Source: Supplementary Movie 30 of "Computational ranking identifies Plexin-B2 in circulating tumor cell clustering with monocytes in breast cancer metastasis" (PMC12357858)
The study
The authors ask whether the transmembrane protein Plexin-B2 (gene PLXNB2, or PB2) has a role in how breast tumor cells associate with each other and with white blood cells, and in metastasis. They lower or remove it in cultured cells and film the cells in suspension.

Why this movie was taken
It is the knockdown half of a pair (Fig. S5h); Movie 29 is the control siRNA (siCon). Here the cells were treated with siPB2, a pool of siRNAs against Plexin-B2. The cell line is not named in the movie list; it is one of the breast cancer lines tested in the paper, possibly SKBR3, HS578T or mouse 4T1. In the general protocol, 20,000 trypsinized, resuspended cells are plated per well in a non-adhesive PolyHema-coated 96-well plate and imaged in an IncuCyte live-cell imager. One greyscale transmitted-light panel, no fluorescent marker. 7 frames (about 6 distinct); no clock is printed and the frame interval is not given. Scale bar 300 µm; field 1.70 x 1.27 mm.

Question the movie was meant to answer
How are Plexin-B2 knockdown cells arranged in suspension, and does this change over time?

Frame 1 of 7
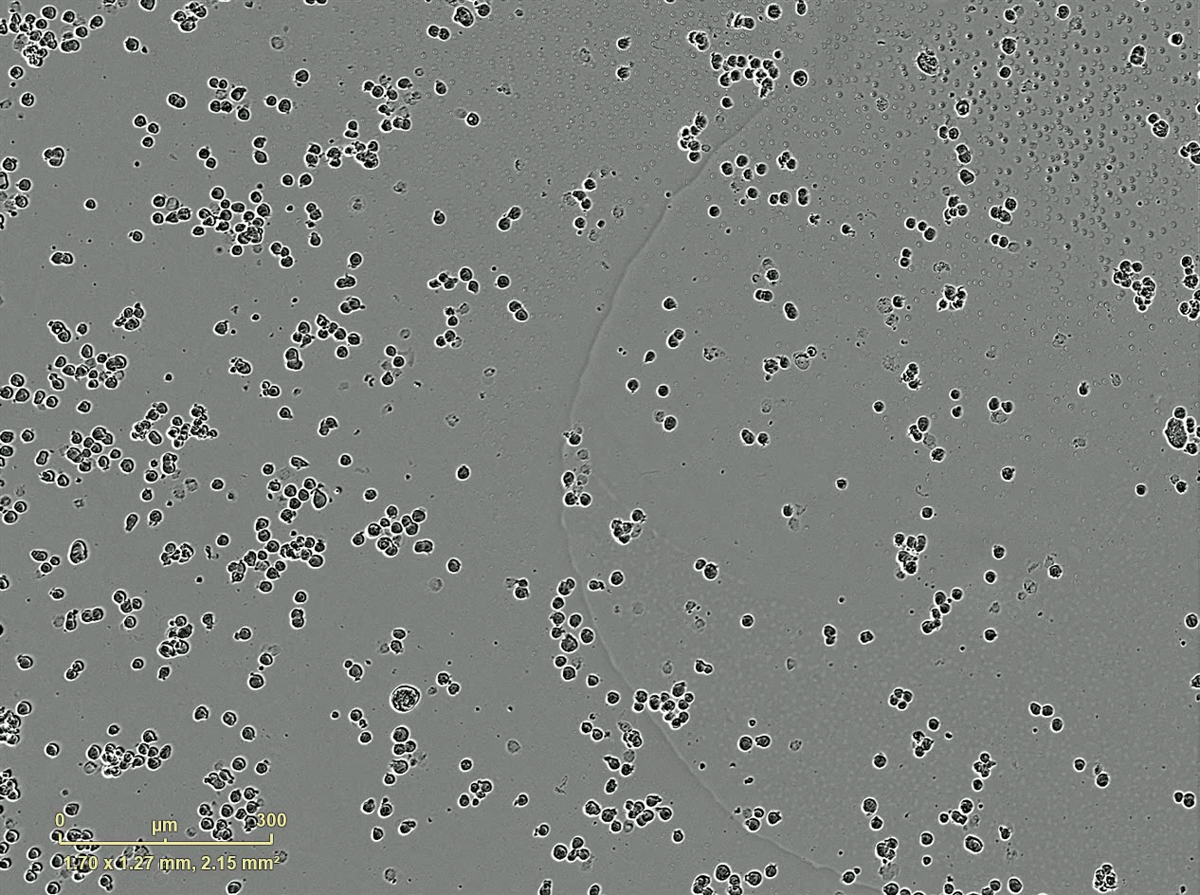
These are breast cancer cells deprived of a surface to grip. Trypsin has rounded them up and probably clipped some of their surface adhesion proteins, and the PolyHema coating denies integrins a foothold, so a cell's main available partner is another cell. In other epithelial cancers, suspended cells that meet first stick through cadherins and other surface receptors, then actomyosin tension pulls loose contacts into compact clusters; clustering can help tumor cells survive detachment and spread. Plexin-B2, a semaphorin receptor, signals through Rap and Rho GTPases and so could influence both adhesion and contractility. The knockdown tests whether these cells still gather when it is reduced, though nothing in this frame reports how much protein remains.

At this first time point the population is mostly dispersed: round cells, roughly 15-20 µm across, lie as singles, pairs and loose groups whose members keep separate outlines, often with gaps between them. Such proximity could reflect settling or incomplete dissociation rather than adhesion. A few tighter knots exist, and one granular body about 40 µm wide could be a giant cell or a compacted cluster. Pale, low-contrast ghosts are probably dead or dying cells. Density is uneven, so encounter rates will differ across the well; the fine bumps on one side are probably coating texture, not cells.

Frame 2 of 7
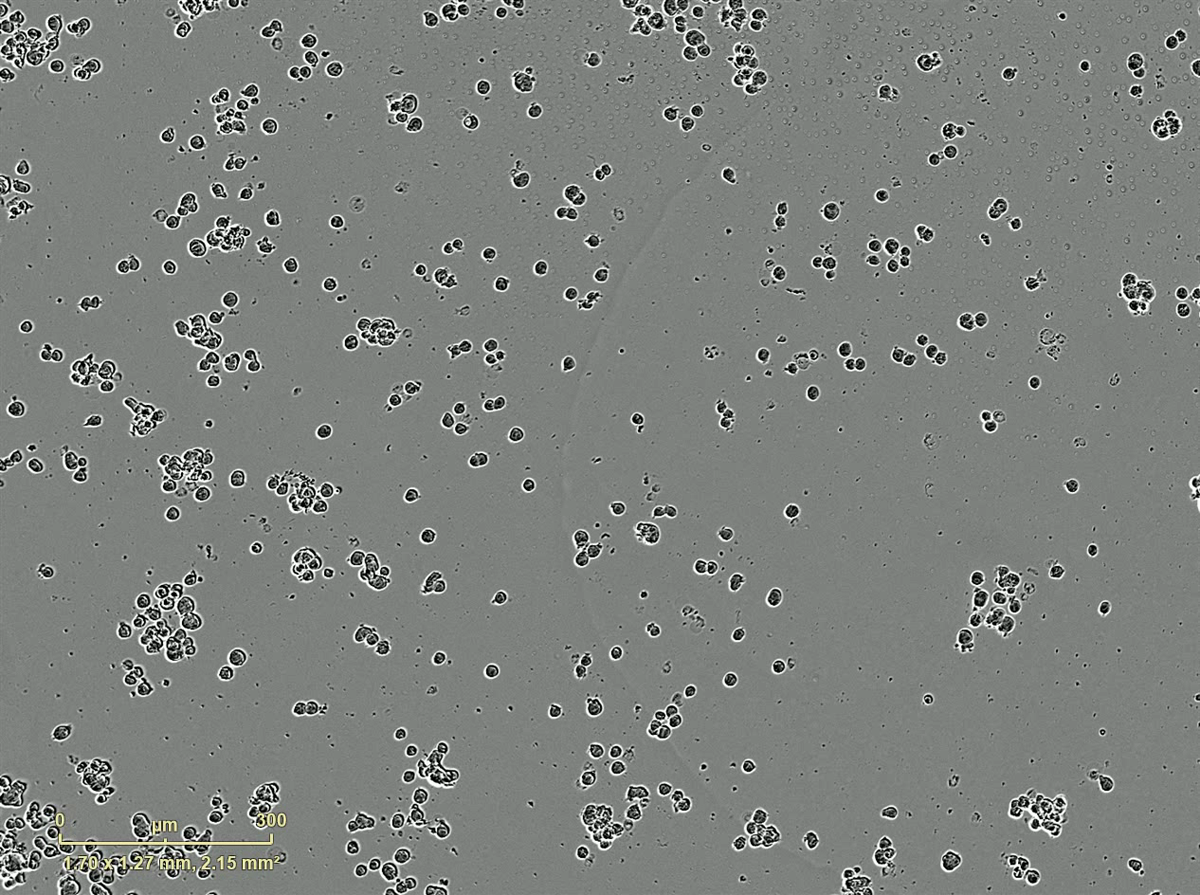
The knockdown cells still gather: over this interval the loose strings and scatter of the crowded side have given way to fewer, more discrete groups, with emptied ground between them. Cells this large barely diffuse, so fluid drift and rolling on the coating probably bring them together, and surface adhesion holds those that meet. Individual cells cannot be followed across the gap, so some grouping may be passive crowding.

Cohesion is uneven. A few small clusters have cells pressed together with partly merged outlines, suggesting real contacts and some contractile tightening. The largest groups are looser: one on the crowded side, about 120 µm across, is an open assembly of round cells with gaps inside, a similar open group of about 130 by 80 µm has formed on the sparse side, and a broad crowd of touching cells lies at the field's edge. Many singles and pairs remain. Residual Plexin-B2, other adhesion receptors or an early time point could all explain this partial clustering. More small particles now lie among the cells, probably blebs and fragments from dying cells.

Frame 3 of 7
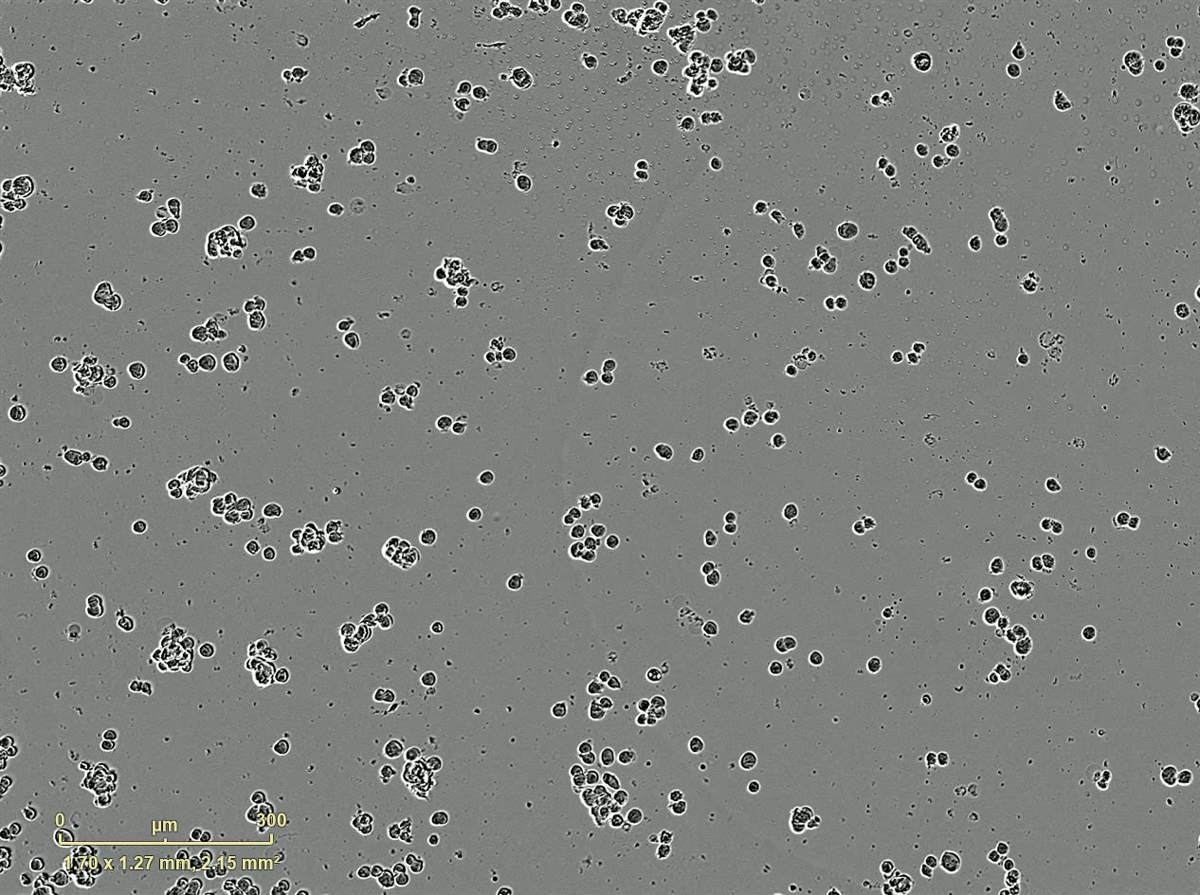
The knockdown cells tighten in some places while they gather only loosely in others. Where the open, gap-filled assembly lay, there is now a denser knot about 60 µm across at its narrower width, with a few cells nearby. If it is the same group, some cells were drawn together, probably by adhesion plus cortical actomyosin tension, while others drifted off. Its neighbors are similarly compact, yet individual cells still bulge from their edges, so compaction is incomplete. In the lower middle, by contrast, cells have newly collected into an open assembly about 140 µm long, in which most keep their own outline, so recruitment there runs ahead of tightening.

Elsewhere contacts look weaker. Cells on the sparse side remain mostly singles, pairs and short chains, and one clump there now appears as an open string, suggesting that some contacts rearrange or fail. Low density also limits encounters. Several pale remnants stay in place while intact cells shift around them, which supports the idea that these cells are not anchored to the coating. Some capacity to cluster therefore persists after siPB2 treatment.

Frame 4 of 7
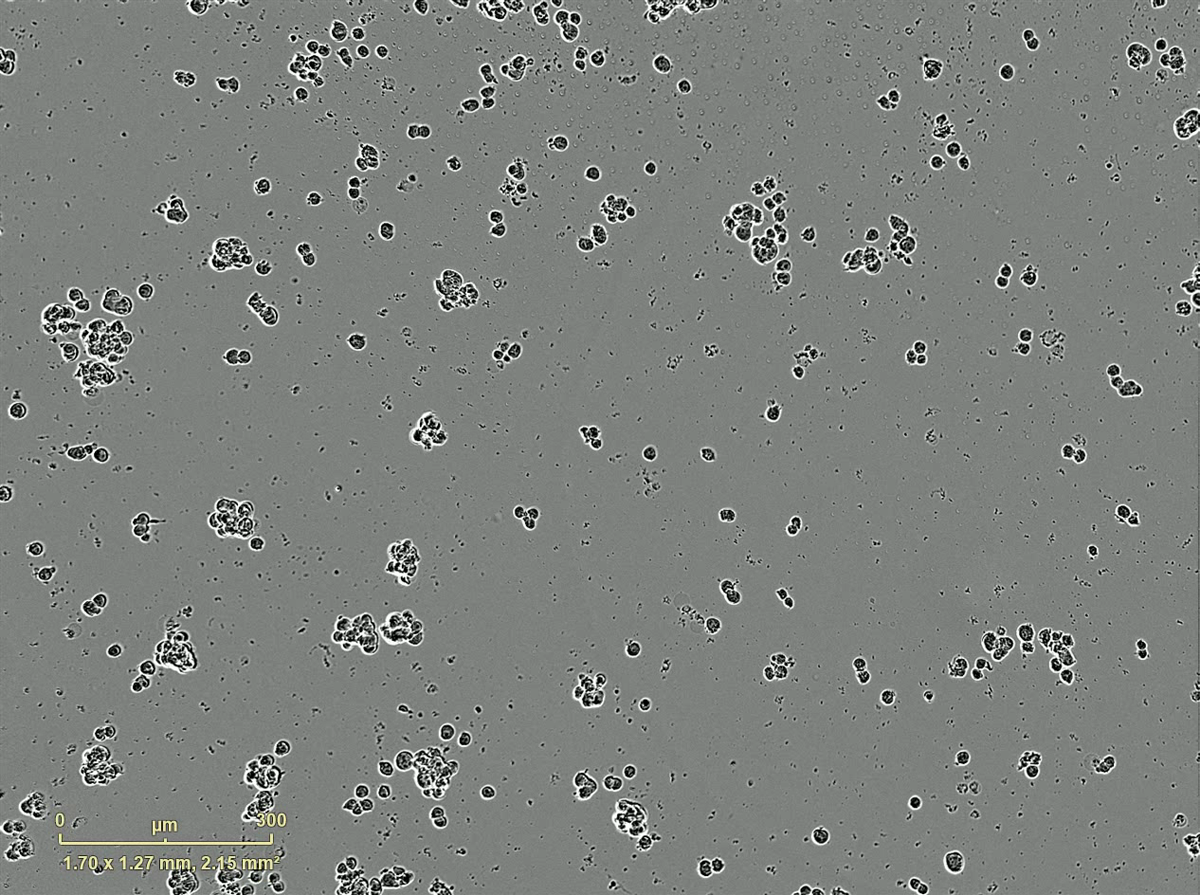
The knockdown cells have moved from gathering one by one to bringing whole clusters together, but the clusters are not yet merging. On the crowded side, a lone clump that had only scattered neighbors now sits among several others in an assembly about 150 µm long, and farther down two knots, each about 60 µm, lie side by side. Each keeps its own outline, so these are either young contacts or mere neighbors. Full coalescence would require cells to exchange neighbors and remodel junctions under cortical tension, which is probably slower than first sticking.

Looser groups have also formed on the sparser side, so the weak clustering there probably owed something to few encounters, as well as any adhesion defect. Drift probably makes these meetings, since pale remnants stay put while intact cells and clusters change position. Many singles and pairs persist, and fine particles have multiplied, consistent with continuing blebbing or death in detached cells, though debris could also be settling.

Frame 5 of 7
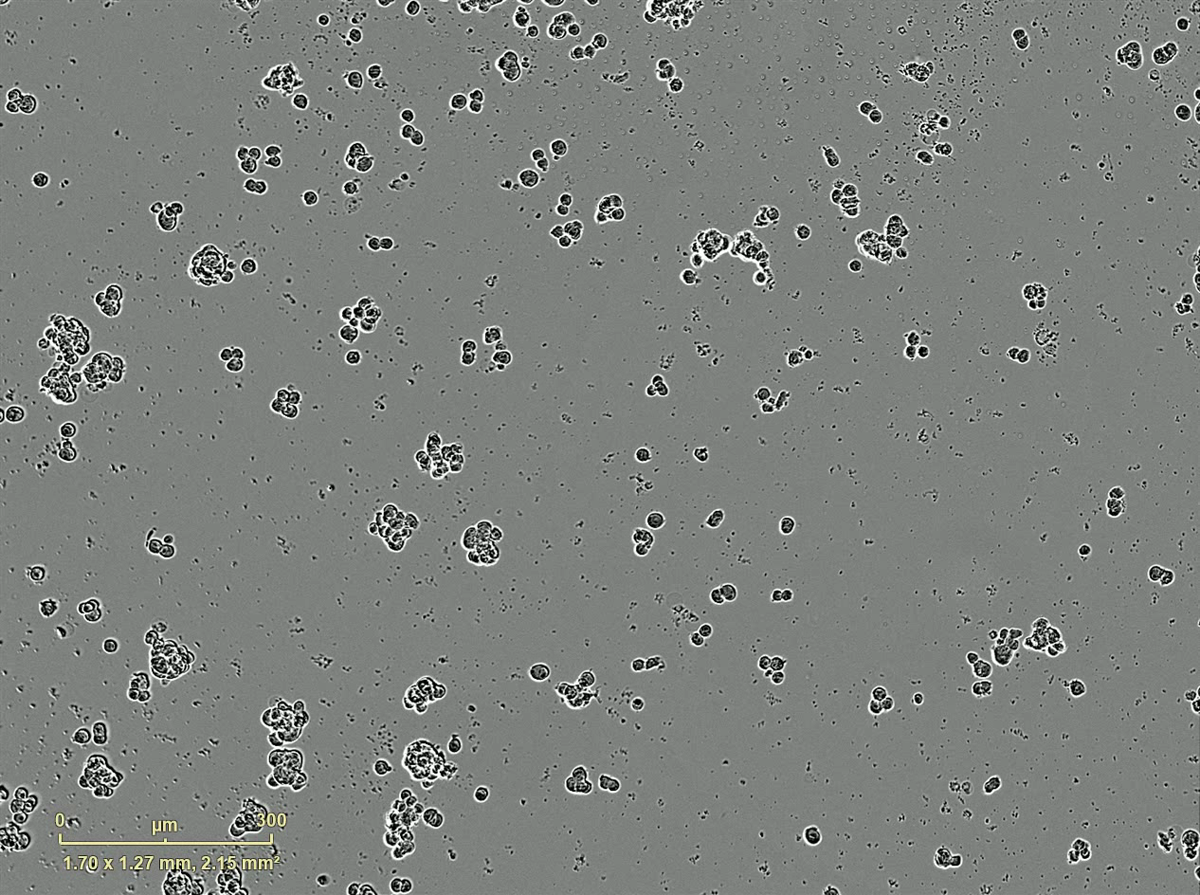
The knockdown cells are strengthening contacts within clusters faster than they fuse clusters together. Several knots now have rounder, more continuous margins, notably one about 65 µm wide on the crowded side, consistent with cells spreading their contacts and pulling inward by cortical tension. The large assembly there has drawn in slightly, to about 135 µm, but three separate lobes persist. The open group in the upper middle has become two denser knots side by side, and the sparse-side group has gathered partly into a tight knot with loose cells beside it.

The two neighboring knots noted earlier are no longer at that site. Two knots of similar size now lie stacked near the scale bar with a seam between them; they could be the same pair carried and turned together or a new encounter, so the pair's fate cannot be read. A small group with a rod-like particle shifts and turns while staying together, which supports real adhesion. Near the upper sparse side, ragged bodies now lie among more fine particles, suggesting fragmentation of dying cells. Many small groups remain.

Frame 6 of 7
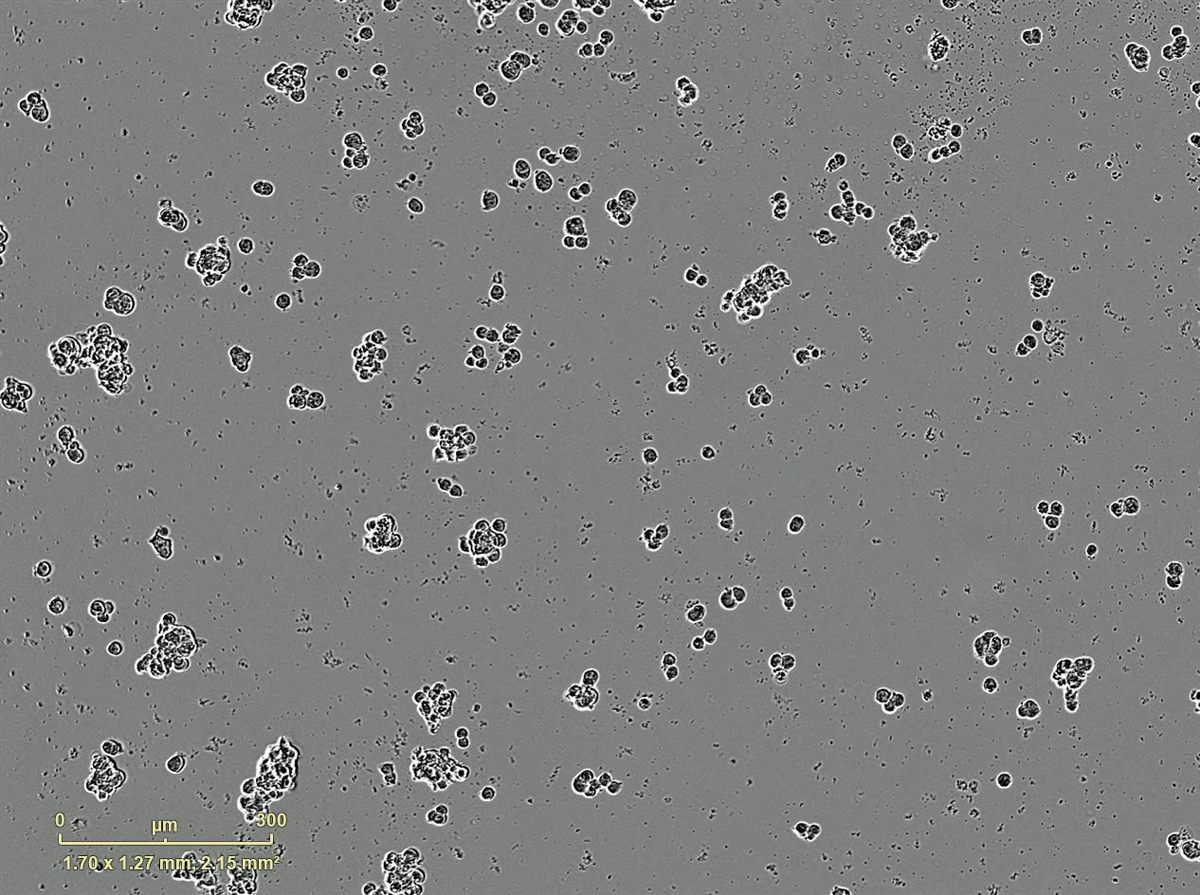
The knockdown cells now join cluster to cluster, and at a few sites the joined clusters share one margin, the step that lagged until now. Near the scale bar, two stacked knots have given way to one elongated body, about 90 µm long with a largely continuous edge and looser cells at its lower end, which may come from a third small knot that lay there. The paired knots in the upper middle have become a single ragged body about 110 µm long, and a small group beside another knot has joined it. These shapes stay elongated, so cells have probably linked at the contact zone without yet exchanging enough neighbors under cortical tension to round up.

Compaction is not uniform: the round knot of about 65 µm now has a rough, bumpy edge, from loosening, blebbing or added cells. Where the small group with the rod-like particle lay, there is an angular clump in which cell outlines are lost and the rod is no longer distinct; tighter contact or cell shrinkage in death could both do this. The large assembly draws in to about 125 µm. Singles and small groups persist, so siPB2 cells can adhere and merge, but each merger so far involves only a few neighboring clusters.

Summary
Deprived of a surface to hold, these tumor cells can use one another as partners. Drift and rolling probably bring them into contact, surface receptors probably hold them, and actomyosin tension probably compacts them. The interval is unknown, so times are frame numbers; frame 7 repeats frame 6. In frame 1 the siPB2 cells are mostly singles, pairs and loose, gap-filled groups. By frame 2 they have gathered into fewer discrete groups, and in frame 3 some tighten into knots about 60 µm wide while others collect loosely. By frame 4 whole clusters lie beside each other, including an assembly about 150 µm long, but they keep separate outlines. Some margins become smoother in frame 5. By frame 6 a few clusters share a margin, as ragged or elongated bodies about 90-110 µm long, and the large assembly has drawn in to about 125 µm. Singles, pairs and small groups persist. Fine particles increase about 3.5-fold by frame 5, then level off.

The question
The siPB2 cells begin largely dispersed, then form many small to medium, irregular clusters (frames 2-4), some of which compact and join (frames 5-6). They never build a large aggregate: clusters above 5,000 µm² hold about 14% of the visible cell area in frame 1 and 9% in frame 6. In the siCon movie that share rises from about 4% to 44% by frame 6 and 61% by frame 9, and the largest aggregate exceeds 600 µm. Yet siPB2 cells still leave the single and paired state (26% to 14% of area; siCon 52% to 20% by frame 6), and their knots are compact, whereas much of the siCon aggregate is a carpet of separately outlined cells around dense cores. The visible difference is therefore in cluster size rather than in first sticking, which fits Plexin-B2 promoting large-scale gathering but does not prove it. This is one field per condition, the intervals may differ, siPB2 starts more grouped, and its visible cell area falls by about a third while the siCon field gains about half, so drift, stacking or cell loss may contribute. Knockdown is not shown here.

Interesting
1. Small but compact siPB2 clusters contrast with human embryonic stem cells, where Plexin-B2 loss gave large, easily broken, less compact aggregates [PMC8517024]. Its role may depend on cell type, or fluid focusing may have enlarged the siCon carpets. I am confident of the size difference and unsure of the cause. Replicate wells, matched density, Plexin-B2 rescue and a gentle shear test would separate gathering from cohesion.

2. Joined clusters stay elongated or ragged (frame 6), so sticking may outpace the neighbor exchange and tension needed for rounding. I am moderately sure of the shapes and unsure of the cause. Brief myosin inhibition, E-cadherin and F-actin imaging, and finer time-lapse would test it.

3. Fine particles increase, with a dense patch around ragged bodies on the upper sparse side (frames 5-6), which may reflect detachment-induced death or settling debris. They become as dense in siCon, at about 1,200 per mm² by frame 6, so their number gives no sign of extra death from the knockdown. Annexin V and a caspase reporter would identify the source.

4. Some pale remnants hold position while intact cells move around them. Dead cells may stick to coating defects, or settled ghosts may simply resist drift. I am fairly sure of the contrast and unsure of the reason. Viability dyes and gentle flow would distinguish these.

